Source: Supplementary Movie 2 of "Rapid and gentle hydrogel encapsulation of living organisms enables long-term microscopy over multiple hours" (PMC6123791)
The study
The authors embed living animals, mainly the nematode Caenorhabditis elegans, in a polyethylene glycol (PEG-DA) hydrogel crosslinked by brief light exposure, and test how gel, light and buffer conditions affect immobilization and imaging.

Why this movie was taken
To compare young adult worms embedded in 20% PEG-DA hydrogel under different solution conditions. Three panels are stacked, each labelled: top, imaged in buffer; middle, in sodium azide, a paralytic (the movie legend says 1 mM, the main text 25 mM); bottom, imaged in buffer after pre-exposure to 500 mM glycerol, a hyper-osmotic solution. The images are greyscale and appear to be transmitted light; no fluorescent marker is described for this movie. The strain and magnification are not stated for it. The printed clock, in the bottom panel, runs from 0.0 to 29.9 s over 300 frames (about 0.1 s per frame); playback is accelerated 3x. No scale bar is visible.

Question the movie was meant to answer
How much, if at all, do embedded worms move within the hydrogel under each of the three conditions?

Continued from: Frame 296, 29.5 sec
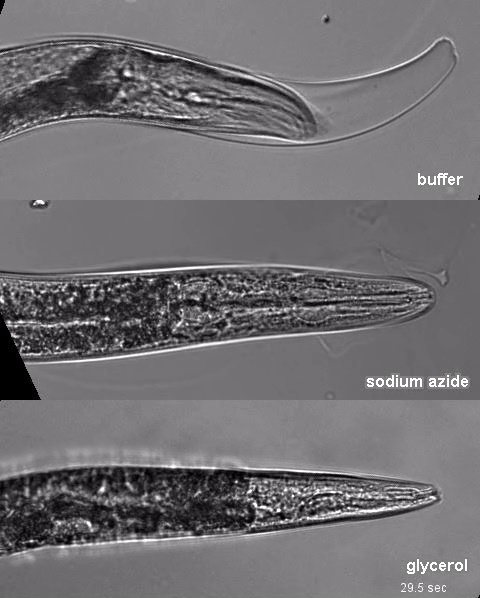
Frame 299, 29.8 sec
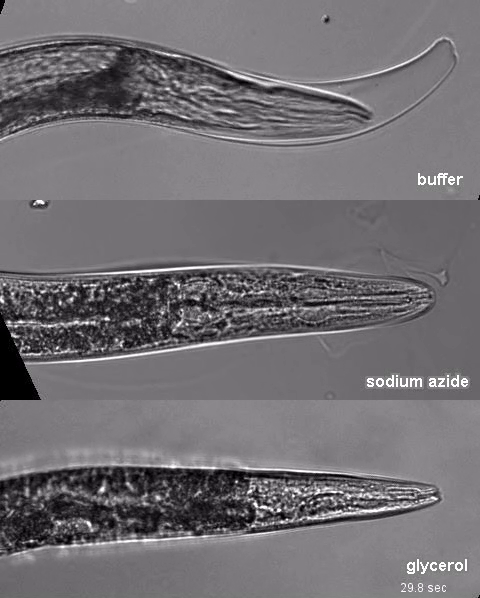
The buffer worm's forward slide gains a large share of head extension, as in the earlier surges. The nose makes about half of its gain by 29.6 s and then settles to a slower, even pace, while the front of the intestine advances steadily and covers about half the nose's distance. The head becomes longer and slimmer, and its hooked tip comes off the wall to point along the mould. Head muscles on the inner side of the bend are probably relaxing, letting internal pressure lengthen the head while hidden body muscle pushes from behind; elastic release could help. The bright structures in the head and at the pharynx-intestine junction fade as wavy lengthwise lines appear and the pale band beside the intestine persists, so roll or tilt probably continues and may exaggerate the lengthening.

The azide worm shows no clear movement, and the glycerol worm's nose continues its slight return toward its lip imprint. At this point the buffer worm is still moving within an intact mould, the azide worm has been visibly still throughout, and the glycerol worm has made only small head movements without sliding.

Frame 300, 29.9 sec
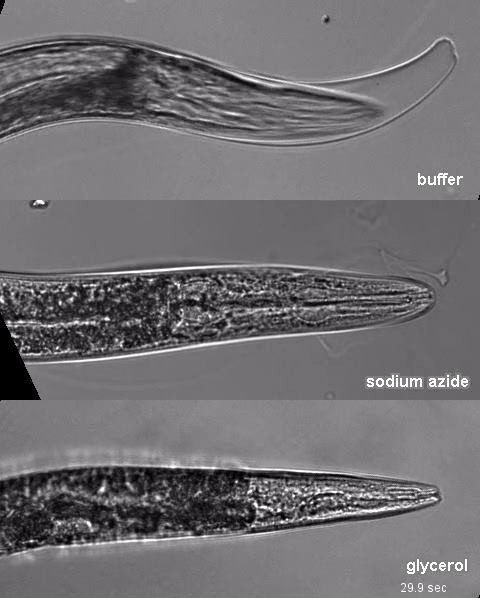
The buffer worm's forward surge continues at the same pace through the last tenth of a second, so there is no sign yet of the drive fading. The nose blurs as it pushes farther along the pocket, and the intestinal granules smear lengthwise as the front of the intestine advances by about two-thirds as much. Head extension and body sliding therefore occur together: head muscles are probably still relaxing under internal pressure while hidden body muscle supplies an increasing share of the forward thrust. Release of stored strain could contribute, and continued roll may exaggerate the lengthening.

The mould keeps its outline, the azide worm shows no visible movement, and the glycerol worm's nose is still partly withdrawn. The recording stops mid-stroke, so it cannot show whether this surge would have refilled the pocket, which none has done since the early retreats.

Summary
Body-wall muscle, working on a pressurised, flexible cuticle, bends and moves the worm, while the gel holds a fixed cast of its shape. The buffer worm's muscles keep working: it backs out of the front of its cast by 1.4 s, nearly refills it by about 2.1 s, then retreats again, reaching 5.9 s with a long empty pocket ahead. From about 7 to 17 s it mostly sweeps and curls its head with little travel. It then surges forward (17.5–17.9 and 22.2–22.9 s), retreats after each (20.2, 23.9 s), and is surging and probably rolling when recording stops at 29.9 s. The cast keeps its outline, so the gel guides the body but permits sliding. Motor-circuit switching probably drives the reversals, though the hidden tail leaves elastic recoil possible. The azide worm stays visibly still, as expected if muscle and neurons lack ATP. The glycerol worm twice pulls in its nose (4.5–5.2 and 21.5–22.5 s) while its body stays in place.

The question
The buffer worm moves a lot: by 5.9 s its intestine front has slid back by more than half a head length, and at 29.9 s it remains well behind its starting place. The azide worm shows only a slow creep, with its nose less than 0.5% of a head length from its starting place at the end. The glycerol worm does not slide, but its nose retracts by about 4% of a head length by 5.2 s and by about 5% at 21.5–22.5 s, with its intestine front moving less than half as far. It recovers almost fully after the first pull, but only partly by 29.9 s after the second. The movie answers clearly for these three animals over 30 s, but only partly for the conditions, because each has one worm and tails are out of view. It cannot show why glycerol helps, or settle the azide dose.

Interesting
First, the buffer worm's head changes apparent length separately from body travel: short and blunt at 21.8 s, then extending faster than the body follows at 22.2–22.5 s. When the head looks short its lips vanish into a rounded end, so the nose is probably curled toward or away from the viewer; co-contraction may add to this. Fairly sure of the out-of-plane curl, unsure how much true shortening there is. Test: three-dimensional head tracking with muscle calcium imaging.

Second, the glycerol worm's nose withdraws quickly, leaves an empty imprint of its lips, and returns slowly, while its midbody hardly moves. The mouth stays in focus and the shift is graded from the tip backward, so the head really shortens, probably by co-contraction of head muscles. Muscle may remain active while the body is held, perhaps because a worm shrunken by glycerol re-swells in buffer and fits its cast tightly. Sure of the movement, unsure why the body is held. Test: measure width before, during and after embedding, and image muscle calcium.

Third, after about 2 s the buffer worm never nearly refills its pocket, despite repeated surges. Reversal drive may dominate, or the narrow curved tip may resist re-entry. Low confidence from one animal. Test: whole-worm imaging, straight versus curved casts, and reversal-defective mutants.

